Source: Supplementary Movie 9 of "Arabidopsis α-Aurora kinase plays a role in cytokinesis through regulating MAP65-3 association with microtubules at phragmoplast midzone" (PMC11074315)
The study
The authors study plant cell division in Arabidopsis thaliana roots, asking whether the α-Aurora kinase acts in cytokinesis and whether it is connected to MAP65-3, a protein that cross-links antiparallel microtubules. Plant cells divide by building a new cell plate with a microtubule-based structure, the phragmoplast.

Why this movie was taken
It is the control for a matching movie of the α-Aurora double mutant aur1 aur2. The plant is a map65-3 mutant carrying a functional MAP65-3-GFP under its native promoter, together with mCherry-TUB6 (tubulin). Live root meristem cells of 5-day-old seedlings, confocal microscope. Three panels of the same field: left, MAP65-3-GFP (grey); middle, mCherry-labelled microtubules ("mCherry-MTs", grey); right, merge (MAP65-3 green, microtubules red). The printed clock, read as min:s, runs from -08:00 to 37:40, which works out at about 20 s per frame; what time zero marks is not stated. No scale bar is visible in the frames seen.

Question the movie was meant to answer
Where is MAP65-3 relative to the microtubules as the cell divides, and how do both signals change over time?

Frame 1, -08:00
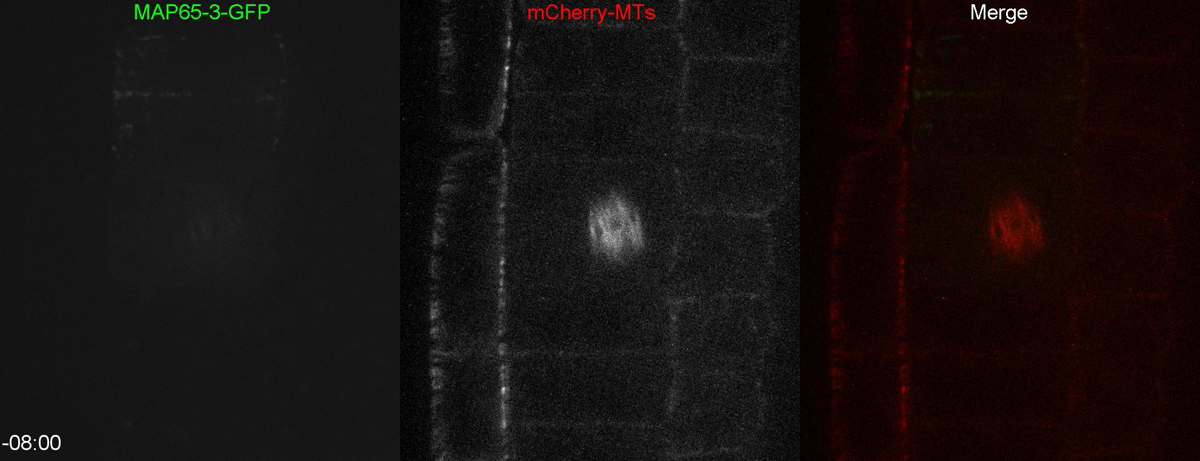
A root meristem cell is in mitosis, with its microtubules gathered into a compact spindle whose fibres run roughly along the cell file. The darker gaps among the fibres are probably chromosomes, which carry no label here, so metaphase is likely but cannot be confirmed. Neighbouring cells keep their tubulin at the cell edges, as expected of interphase cortical arrays, and the dividing cell's cytoplasm has few other microtubules.

In plant cells generally, the spindle gives way after anaphase to the phragmoplast, two opposing sets of microtubules that guide vesicles to the midplane. The vesicles fuse into a cell plate, which grows outward until it joins the parent wall. MAP65-3 cross-links antiparallel microtubules where the two sets overlap, holding them together. Because MAP65-3-GFP is functional here and α-Aurora is intact, this cell shows the normal timetable against which aur1 aur2 can be judged: when MAP65-3 concentrates at the midzone, and whether it follows the microtubules outward.

For now MAP65-3 is only a faint haze over the spindle, with no midzone band, so the bright spindle microtubules carry little of it. A thin MAP65-3 line at a cross wall farther along the file may be left from an earlier division.

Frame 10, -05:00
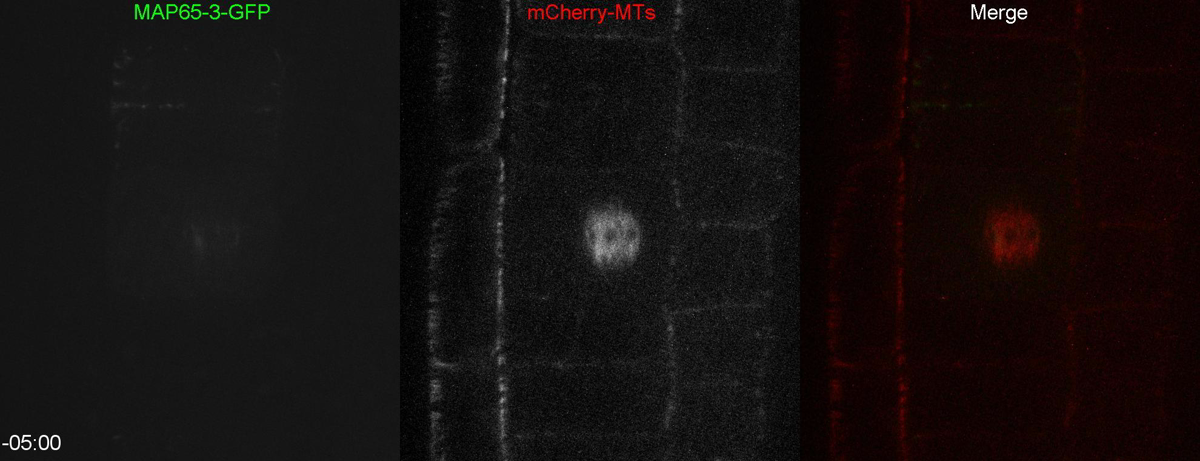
The cell is still holding its spindle, and anaphase is not yet evident: over three minutes the microtubules do not split into two separating halves and no phragmoplast forms. The spindle does become tidier, going from a slightly slanted array to a squarer, blunter one with its fibres closer to the long axis of the cell file. The darker gaps now lie nearer the equator, which fits chromosomes gathering at a metaphase plate, though without a DNA label this remains an inference. Kinetochore fibres attaching and balancing their pull could produce this; slight rotation of the spindle in the focal plane is an alternative.

MAP65-3 has become a little clearer, resolving from haze into faint streaks that run lengthwise within the spindle. It probably binds a few bundles, perhaps where microtubules from opposite poles overlap, but most of the bright tubulin still carries little of it. It has not formed the crosswise midzone band expected once the phragmoplast assembles.

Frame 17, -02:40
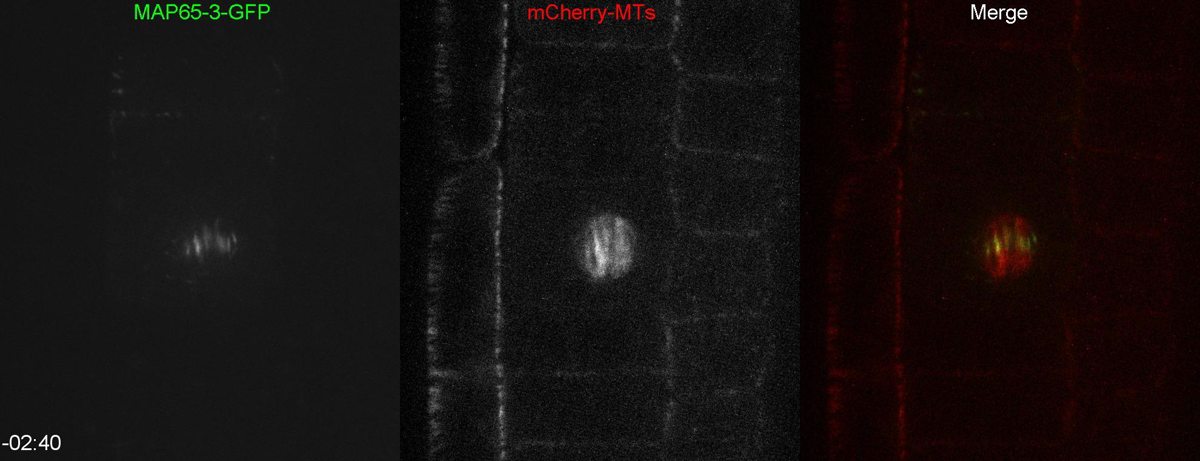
The cell has probably entered anaphase, and MAP65-3 is now loading onto the bundles left between the separating chromosomes. Until about -04:00 the spindle keeps its unlabelled gaps near the equator. By -03:20 those gaps have gone and long microtubule bundles run through the middle, as expected if the chromosomes have left for the poles. Without a DNA label this remains an inference, and the spindle has not clearly lengthened.

MAP65-3 brightens sharply over the same short period, its faint streaks becoming a row of short, distinct segments, side by side across the equator. They lie along tubulin bundles but cover only their middle portions, leaving the polar ends largely bare. This fits selective cross-linking where microtubules from opposite poles overlap, rather than binding along their whole length. In other work, falling mitotic CDK activity lets MAP65 proteins bind the midzone, a plausible trigger here.

The segments are not yet a compact midline, so this is probably a phragmoplast precursor.

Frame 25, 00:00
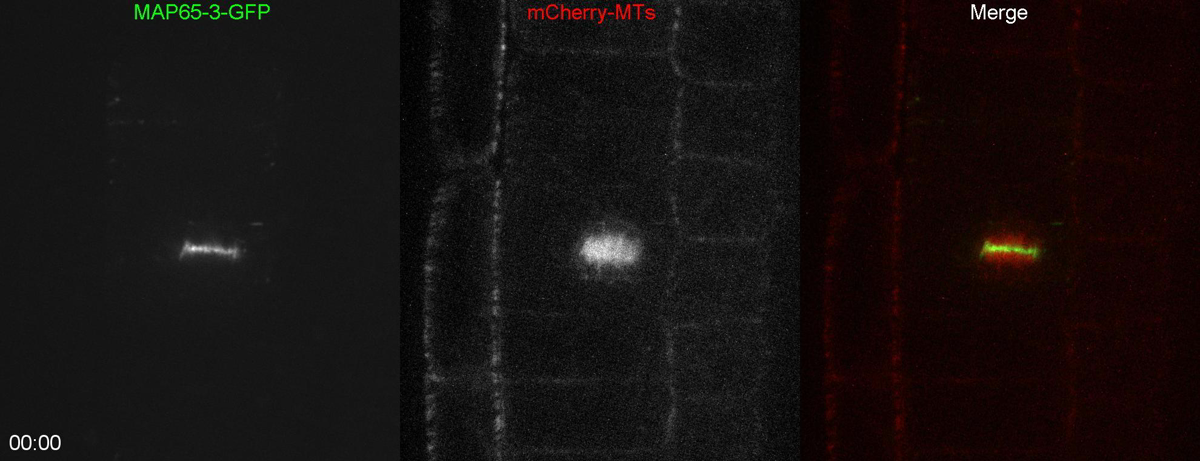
The cell has turned its anaphase midzone into an early phragmoplast. The separate MAP65-3 segments shorten toward the equator and align from about -01:40 to -01:00, then join into a thin, nearly continuous line by -00:20. Antiparallel overlaps are thus probably becoming short and in register, which would give cell-plate vesicles one flat plane to target.

Over the same period the long spindle bundles fade at their polar ends and tubulin concentrates beside the midline, making the array short and dense but only slightly wider. Polar depolymerisation combined with new, short microtubules near the midzone would explain this; sliding alone would tend to lengthen the array. MAP65-3 spans the array's width but only a sliver of its length, so it marks the overlap, not the microtubules generally.

Clock zero probably marks this compact-midline stage. Outward expansion has hardly begun: both signals still end well short of the side walls. The cell plate itself is unlabelled.

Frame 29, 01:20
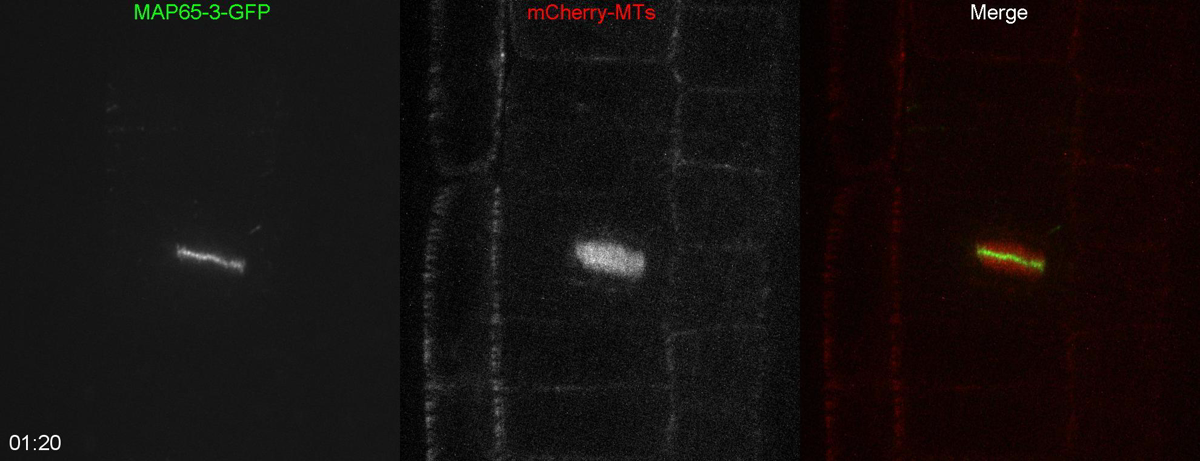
The young phragmoplast has begun to expand, and quickly. Its microtubule array changes little until 00:40, then widens within 40 s, so that by 01:20 it is about a quarter wider than at clock zero, extending at both edges, while the last wisps of tubulin toward the poles fade. What remains is a dense, sharp-ended block, as expected if old spindle remnants disassemble while microtubules spread or are added at the rim.

MAP65-3 widens in step, by about a quarter, and reaches both edges while staying a thin midline. Its total signal, and that of tubulin, stay almost constant, so both become weaker along the midline as the array widens. This early widening could therefore be largely a spreading of existing material; new microtubules cross-linked at the rim while older ones are lost would look the same, and bleaching adds to the dimming.

The phragmoplast also tilts by about 10° while the surrounding walls keep their angle, so it is turning within the cell rather than with the root. With both edges still short of the side walls, it probably lacks firm anchorage there. Faint tubulin lines on one polar side, from about 00:40, may outline a reforming daughter nucleus, but this is tentative.

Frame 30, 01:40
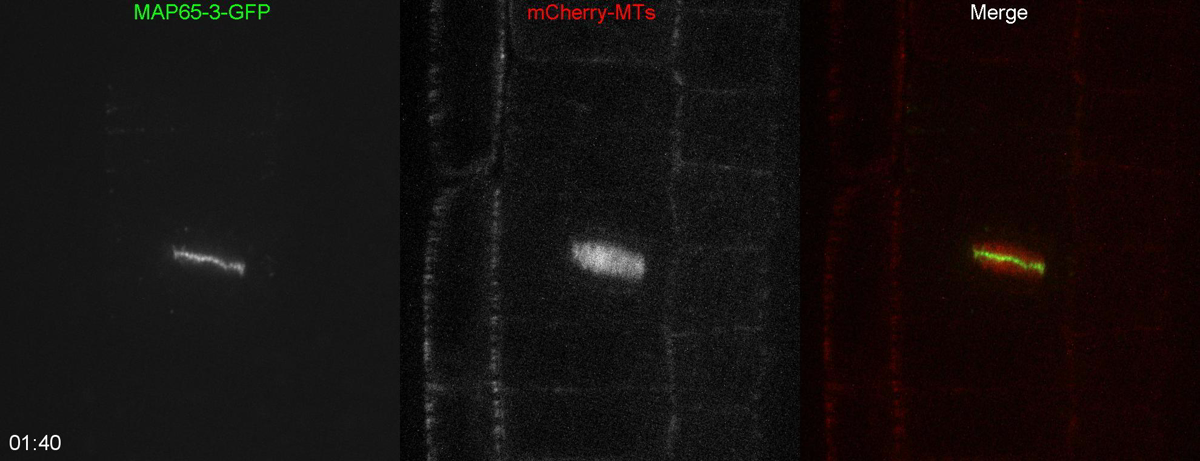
The phragmoplast is probably still expanding, but 20 s adds little. Its microtubule array and MAP65-3 line both reach slightly further toward the more distant side wall, while the edge nearer a wall hardly moves. The gain is only about 6%, too small to establish one-sided growth. MAP65-3 still reaches the advancing edge as a thin midline, so overlaps there are probably cross-linked about as fast as the array widens.

The phragmoplast holds its tilt without turning further, and neither edge has reached the parent wall. A short MAP65-3 rod near the nearer wall, visible until 01:20, is gone now. It lay well to one polar side of the division plane and had no clear tubulin beneath it, so it was not a link between the midline and the cortex. A different, faint MAP65-3 spot is now detectable at the nearer wall, in line with the midline, with no tubulin between it and the phragmoplast. The faint polar tubulin lines are also less distinct, weakening the earlier suggestion that they outline a daughter nucleus.

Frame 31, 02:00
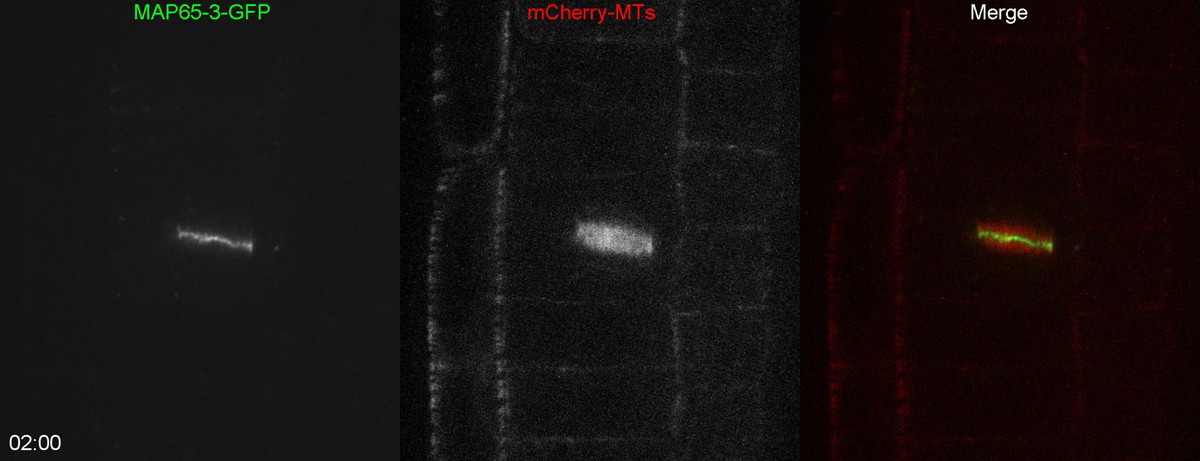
The phragmoplast is still in early expansion. Its microtubule array and MAP65-3 line widen together by another 4-8%, and MAP65-3 still ends flush with the tubulin at both edges. Measured against the parent walls, most of this gain is on the edge nearer a side wall, while the opposite edge hardly moves. The previous interval showed the reverse, so the combined evidence does not support one-sided growth; the array probably widens in small, uneven steps at either rim.

The disc loses about 3° of tilt, so it can still turn in the cell. No central clearing of microtubules has begun, so the array is still a solid disc.

The MAP65-3 spot at the nearer side wall persists and is brighter, roughly in line with the midline and separate from the rod seen off the division plane at 01:20. It could mark MAP65-3 at the cortical division site, or on a few cortical microtubules, but no tubulin connects it to the phragmoplast, so this is a guess.

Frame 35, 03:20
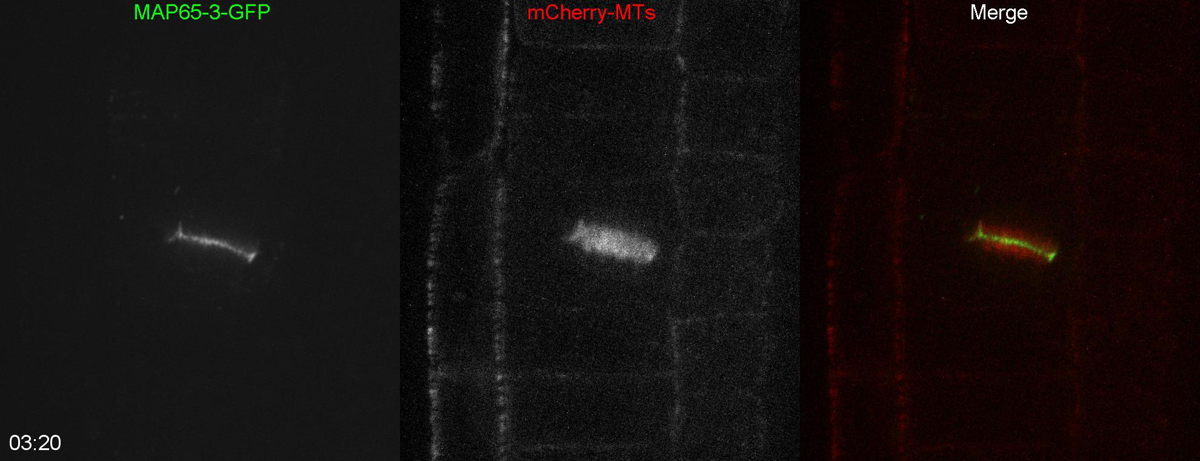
The phragmoplast keeps expanding and its leading edges are becoming distinct from its interior. The dense microtubule array widens by about 10%; counting the sparse tips, it and the MAP65-3 line gain 15-20%, with more of this toward the more distant side wall. This gives some support for biased growth, which earlier notes could not establish.

On that side the blunt edge frays from 02:20, and by 03:00 tubulin forms a pointed, forked tip. MAP65-3 extends into it as a thin streak plus a short side branch. New microtubules there are probably cross-linked while still poorly aligned. At the opposite edge, a bright slanted tubulin bundle forms and MAP65-3 collects into a brighter end spot, perhaps marking a denser group of new overlaps.

The interior remains filled with microtubules, so central clearing is not yet evident. The tilt increases by 5-7°, more than regaining what was lost at 02:00, and neither edge has reached a wall. The MAP65-3 spot at the nearer wall is dimmer than at 02:00 but stays detectable, still close to the line of the midline. It is therefore not a single-frame flicker, though its identity is unproven.

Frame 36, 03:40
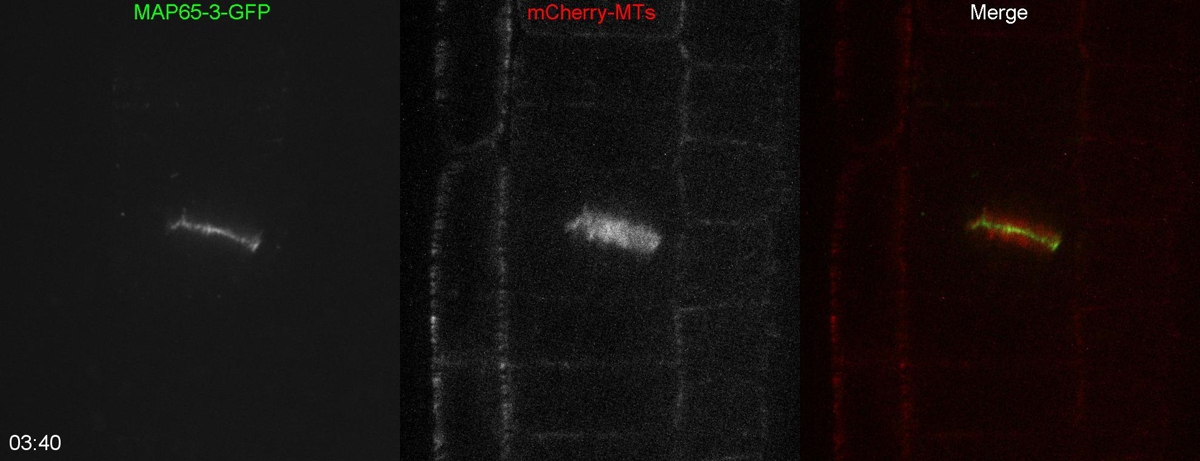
The phragmoplast is consolidating the advance toward the more distant side wall rather than expanding evenly. Relative to the parent walls, the forked tubulin tip gains only about 3% of the array's width, while the opposite edge holds still. This is small, but it continues the earlier bias.

MAP65-3 now fills the tip as a brighter streak continuous with the midline, and its side branch has shrunk, although a short tubulin spike remains at that spot. This mildly supports the idea that poorly aligned new bundles are drawn into the flat plane; loss of the misaligned bundles or a slight focus change could look the same. The tip is much shorter along the division axis than the main block, so its microtubules are probably still sparse and short.

At the opposite edge, the MAP65-3 end spot dims by roughly a tenth but stays compact, so this group of overlaps is still in place. The faint MAP65-3 spot at the nearer wall also persists, in line with the midline. The interior remains filled with microtubules, and neither edge has reached a wall.

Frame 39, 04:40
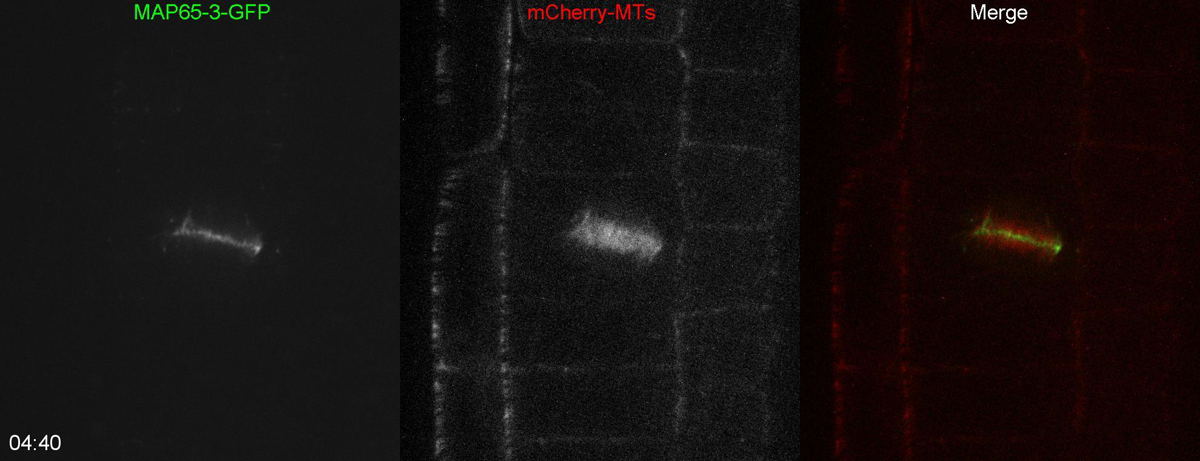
The phragmoplast is filling in and remodelling its rim, and rocking, rather than widening. Its overall microtubule span changes by no more than a few percent relative to the parent walls. Toward the more distant side wall, the forked tip loses its notch by 04:20 and becomes a blunter part of the main block, probably because new microtubules are added between the sparse leading bundles.

By 04:40 an oblique tubulin spike stands out there again, with a MAP65-3 streak along it, while fainter MAP65-3 wisps reach slightly past the dense array. The rim therefore probably keeps producing poorly aligned, cross-linked bundles. This qualifies the previous note: the side branch was not lastingly drawn into the plane, although focus changes could contribute.

The disc loses roughly 6-8° of tilt by 04:20 and regains most of it by 04:40, the two ends swinging in opposite directions, so it is still only loosely held. At the end nearer a side wall, MAP65-3 loosens by 04:20 and regathers into a bright spot by 04:40, so such clusters recur. The faint spot at that wall persists throughout, roughly in line with the midline. This keeps the cortical-site idea alive, but no tubulin links it to the phragmoplast. The interior has not cleared.

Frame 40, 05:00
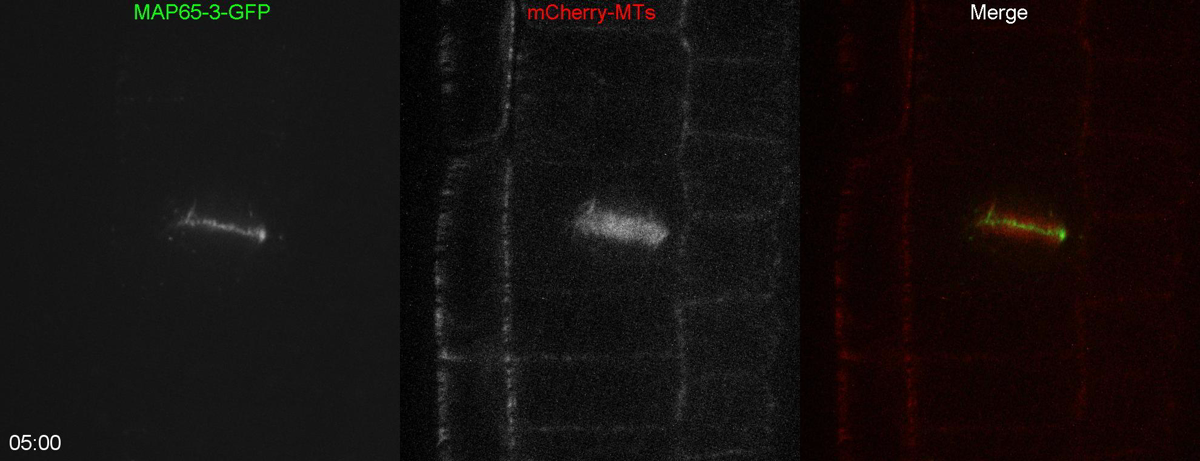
The phragmoplast continues to rock rather than widen. Its microtubule array gains at most a couple of percent relative to the parent walls, and the disc loses about 2-3° of tilt while the walls keep their angle. The edge nearer a side wall swings one way and the opposite edge the other, so the disc pivots about its middle, as it did more strongly over the previous minute. It is therefore probably still loosely held, with forces on its rim able to swing it; the frames cannot show what pulls.

The oblique tubulin spike toward the more distant wall persists and stands out more clearly from the main block, still with MAP65-3 along it. This supports a cross-linked bundle lasting at least 20 s rather than flicker.

At the opposite edge, the MAP65-3 end spot is somewhat brighter. The faint spot beyond it also persists, as it has since 01:40, roughly in line with the midline, but with no tubulin bridge its link to the cortical division site remains a guess. The interior is still uncleared.

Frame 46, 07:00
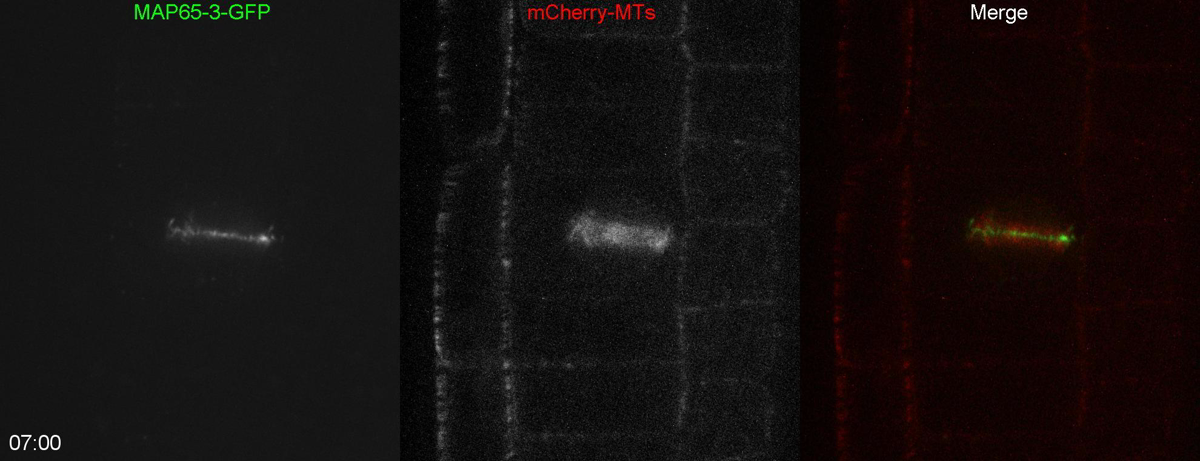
The phragmoplast has resumed widening, but in a burst: its microtubule array gains roughly 10% between 05:00 and about 06:00, then holds. Both rims advance, the one facing the more distant side wall somewhat more. There the single oblique spike gives way to a broader fringe of slanted bundles, with MAP65-3 as a jagged, branched end. A short MAP65-3 rod lies detached just ahead of this rim at 06:00, touches it by 06:20 and stands upright on it by 07:00. The rim thus probably gains some bundles that form nearby and are then captured, besides any nucleated within it.

At the opposite rim, the bright MAP65-3 cluster hardly moves relative to the parent wall, while a fainter, forked MAP65-3 extension grows past it. The cluster thus seems to mark overlaps left behind by the rim rather than a travelling leading edge. The extension approaches the earlier faint spot, but no tubulin clearly bridges to the wall, so cortical contact remains unproven.

A similar faint MAP65-3 spot also appears from about 05:20 at the more distant wall, close to the height of the disc although the rim is still far away. Spots at both walls make a mark at the cortical division site more plausible, but not certain. The disc becomes nearly level by about 06:20, then tilts partly back, supporting loose anchorage. Its interior still has no clear microtubule-free centre.

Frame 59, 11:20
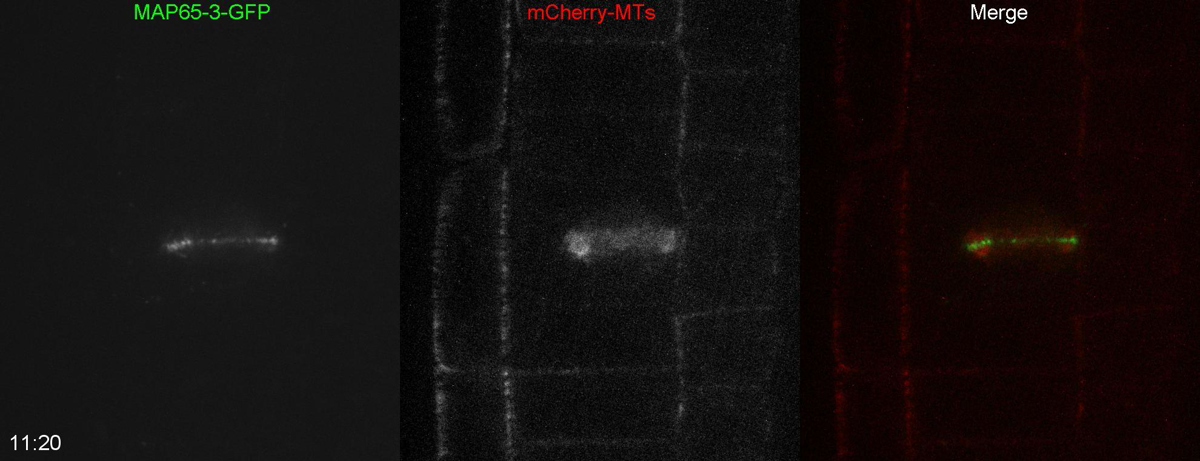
The phragmoplast is beginning to change from a solid disc into a ring. Tubulin fills the interior until about 09:20, then gathers at both rims from 10:00, most strongly toward the more distant side wall, while the centre dims by 11:20. Photobleaching alone would not brighten the rims, so older central microtubules are probably disassembling while new ones form outside. Clearing is still partial. In other work, MAP kinases are among the kinases that phosphorylate MAP65s, and this generally lowers their microtubule binding (PMC6421500).

MAP65-3 stays at the midline, but its central line breaks into dimmer beads, probably marking surviving overlaps, while its ends stay brighter. Central MAP65-3 and tubulin dim together, each by roughly 40-50%.

The array widens by roughly 10%, almost all toward the nearer wall, and by 11:20 its end lies against that wall's tubulin or within about 2% of the array's width, so contact is likely. The tilt passes through level and slightly reverses. Until about 09:40 both ends swing in opposite directions, as in the earlier pivoting; from about 10:00 the nearer end holds its height, just as it closes on the wall. That would fit anchorage beginning there.

